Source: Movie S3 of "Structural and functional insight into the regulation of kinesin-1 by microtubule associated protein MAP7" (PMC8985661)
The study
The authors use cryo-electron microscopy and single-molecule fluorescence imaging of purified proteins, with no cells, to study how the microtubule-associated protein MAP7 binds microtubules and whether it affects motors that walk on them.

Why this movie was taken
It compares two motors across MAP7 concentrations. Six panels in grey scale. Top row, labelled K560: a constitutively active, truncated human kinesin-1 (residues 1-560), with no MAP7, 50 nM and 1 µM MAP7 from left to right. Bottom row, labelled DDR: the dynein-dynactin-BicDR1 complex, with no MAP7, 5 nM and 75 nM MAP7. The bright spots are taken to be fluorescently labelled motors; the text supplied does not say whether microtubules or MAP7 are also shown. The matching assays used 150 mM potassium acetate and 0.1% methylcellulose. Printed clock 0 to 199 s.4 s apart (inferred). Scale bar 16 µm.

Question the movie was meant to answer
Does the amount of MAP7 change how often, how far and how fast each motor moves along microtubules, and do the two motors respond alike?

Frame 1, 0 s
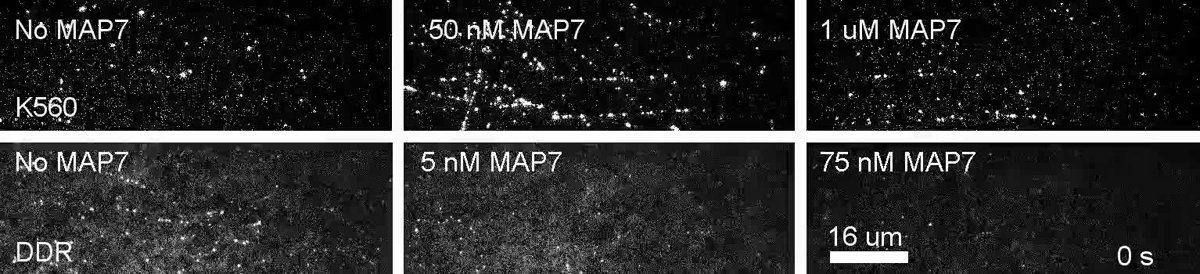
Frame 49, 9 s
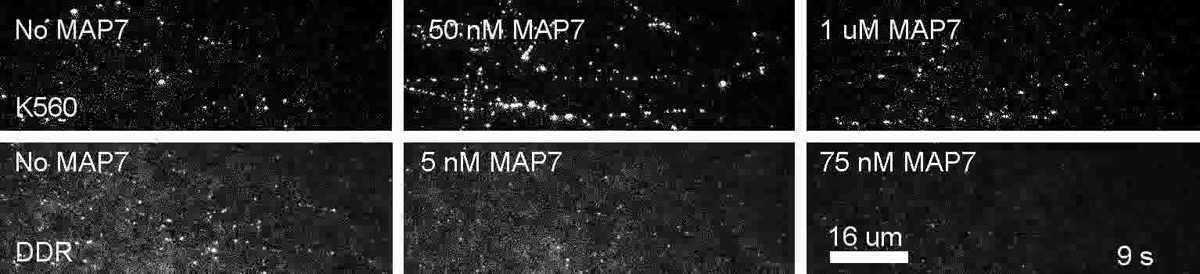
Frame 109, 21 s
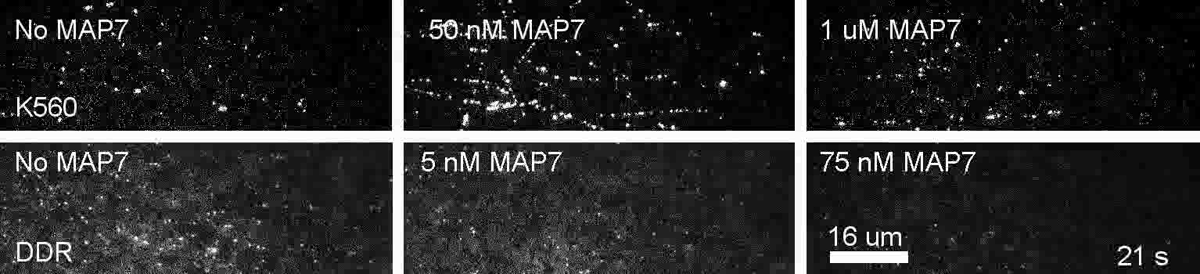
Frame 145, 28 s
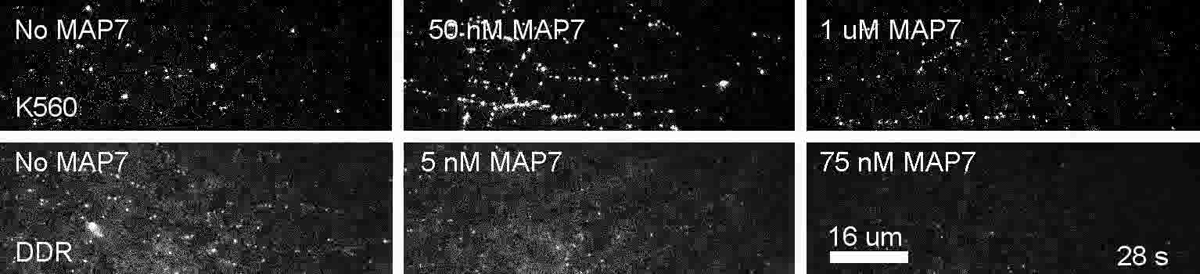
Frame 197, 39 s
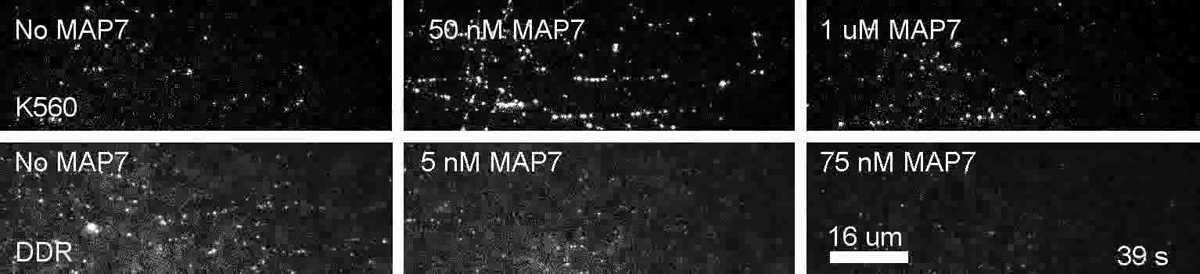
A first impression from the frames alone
MAP7 separates kinesin loading from kinesin speed: loading rises then partly falls, while speed only falls. The notes measured about 1.5, 8.5 and 3.1 run starts per 10 µm of filament per minute at 0, 50 nM and 1 µM MAP7, with median speeds of about 0.8, 0.7 and 0.5 µm/s. The panels show sparse, dense and intermediate traffic throughout. Loading is biphasic, but slowing is monotonic, so one effect such as lattice blocking cannot easily explain both. Inference: MAP7 tethers the stalk and so raises landing and adds drag, while its overlap with the motor footprint cuts landing again at high coverage. Limits: one field per condition, and motor concentration and filament labelling cannot be verified from the movie.

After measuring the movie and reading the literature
MAP7 boosts kinesin traffic, then slows it
Adding a little MAP7 puts many more kinesin motors on microtubules and adding a lot removes part of that gain, while the motors get slower overall; the source paper already plots exactly this.

Two limits first: the movies cannot test what slows the motor, and the captions and supplementary figures that identify movies S5 and S6 could not be opened. 

MAP7 binds microtubules and also holds kinesin-1. The first reader saw that loading of truncated kinesin (K560) rises and then partly falls with MAP7, while speed only falls. 

The pixels agree on loading. Along 22 filaments, tracks give 2.05, 14.6 and 4.99 starts per 10 µm per minute at 0, 50 nM and 1 µM MAP7, or 2.05, 9.6 and 4.5 after joining broken tracks. All 6 filaments at 1 µM exceed all 7 controls, and 8 of 9 at 50 nM exceed all 6 at 1 µM. The 50 nM rate itself is uncertain, because the panel is denser than any simulation I made. 

Median speeds are 0.72, 0.59 and 0.43 µm/s. The fall at 1 µM is firm: 6 of 6 filaments are slower than all 9 at 50 nM. The first step is weak in this field (P = 0.04); one control filament is slower than every 50 nM filament, controls slow during the movie, and including very slow tracks narrows the gap to 0.63 versus 0.57. The paper's titration shows that step more clearly. 

The interpretation is half supported. Tethering for recruitment and footprint overlap for inhibition are the paper's conclusions from truncations and cryo-EM. Drag from the tether is not required: the supplement reports 50% slowing of K560 with MAP7-N, which lacks the kinesin-binding domain, and S6, probably that experiment, falls 51% with 6 of 6 filaments below all controls. Obstacles alone are not a full answer either, since K490, without part of the stalk, slows only 10% with intact MAP7 in the supplement (23% in my S5 sample). The authors suggest stalk-microtubule contact. A share from the projection domain remains possible, given 37% slowing of full-length kinesin and the chimera data. 

Crowding is unlikely: traffic is lighter at 1 µM, and speed does not fall with local spot number. 

None of this is new. Figure 2E plots run frequency near 1, 2.8, 1.6 and velocity near 0.83, 0.63, 0.50 µm/s at these doses, and the text contrasts velocity with run frequency and names candidate causes. Figure 3 holds the domain tests the first reader proposed. PMC5902456 earlier reported more landing with lower speed; PMC6446838 found dose-dependent landing but no clear MAP7 slowing of K560. 

The finding is real, ordinary and already the published result of this movie.

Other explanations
1. Tether drag as main cause of slowing (first reader): about 20%. For: the paper leaves projection-domain binding open; full-length kinesin slows 37% against 10% for K490 at the same 100 nM MAP7; the chimera carrying the MAP7 projection slows strongly (Fig. 3G). Against: K560 with MAP7-N, lacking the kinesin-binding domain, slows more (50%). 
2. Stalk (490-560) contact with the lattice, the authors' suggestion: about 25%; fits 50% vs 10%; not testable here. 
3. Motor crowding: about 5%. Against: 1 µM traffic is lighter than 50 nM (flux 1.68 vs 5.79 runs/min) yet slower, and local spot number does not predict lower speed (Spearman +0.09 and +0.06). Limit: total spots per 10 µm differ less (2.65 vs 3.65), as many 1 µM spots are stationary. 
4. Unequal motor input or gain makes the loading curve: under 5% for the shape, since the seven-dose plot shows it, but it may affect the fold change (about 5-7 here, about 2.8 in Fig. 2E). 
5. Tracking artefact: under 3% for the loading order and the 1 µM speed; about 15% for the small 0 to 50 nM speed step as seen in this one field. 
6. Lattice blocking alone: cannot give the rise at 50 nM.

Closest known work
PMC8985661 (source, opened): same data, same conclusion, with fitted arms (2.4 nM activation, 1.2 µM inhibition). Nothing is left as new in the finding itself. 
PMC5902456 (passages opened): MAP7 raised K560 landing about 15-fold and cut speed 434 to 327 nm/s; one MAP7 dose, no falling arm. 
PMC6446838 (passages opened): K560 landing rises with MAP dose, up to 23.6-fold; MAP7D3, but not MAP7, very significantly slowed K560, which differs from the slowing here; no falling arm in the passages read. 
PMC6139881 (crowding and pausing, search result only).

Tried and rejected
A noise-scaled threshold nearly missed the 50 nM panel and was replaced. Space-time correlation was dominated by stationary spots. One 1 µM filament had the wrong direction in a check, corrected by eye from the kymograph in a check. Near-zero local speeds rise (3.6, 10.1, 13.2% below 0.15 µm/s) but wrong links to stuck spots could cause this, so no pause claim. In S6 at 100 nM the median tracked length (6.0 µm) is not shorter than control (4.7), against a simple picture in which every obstacle detaches the motor, though from 42 runs with a length-biased sample. No repeated frames; mean signal fell about 13% over the control panel (8.2 to 7.1).

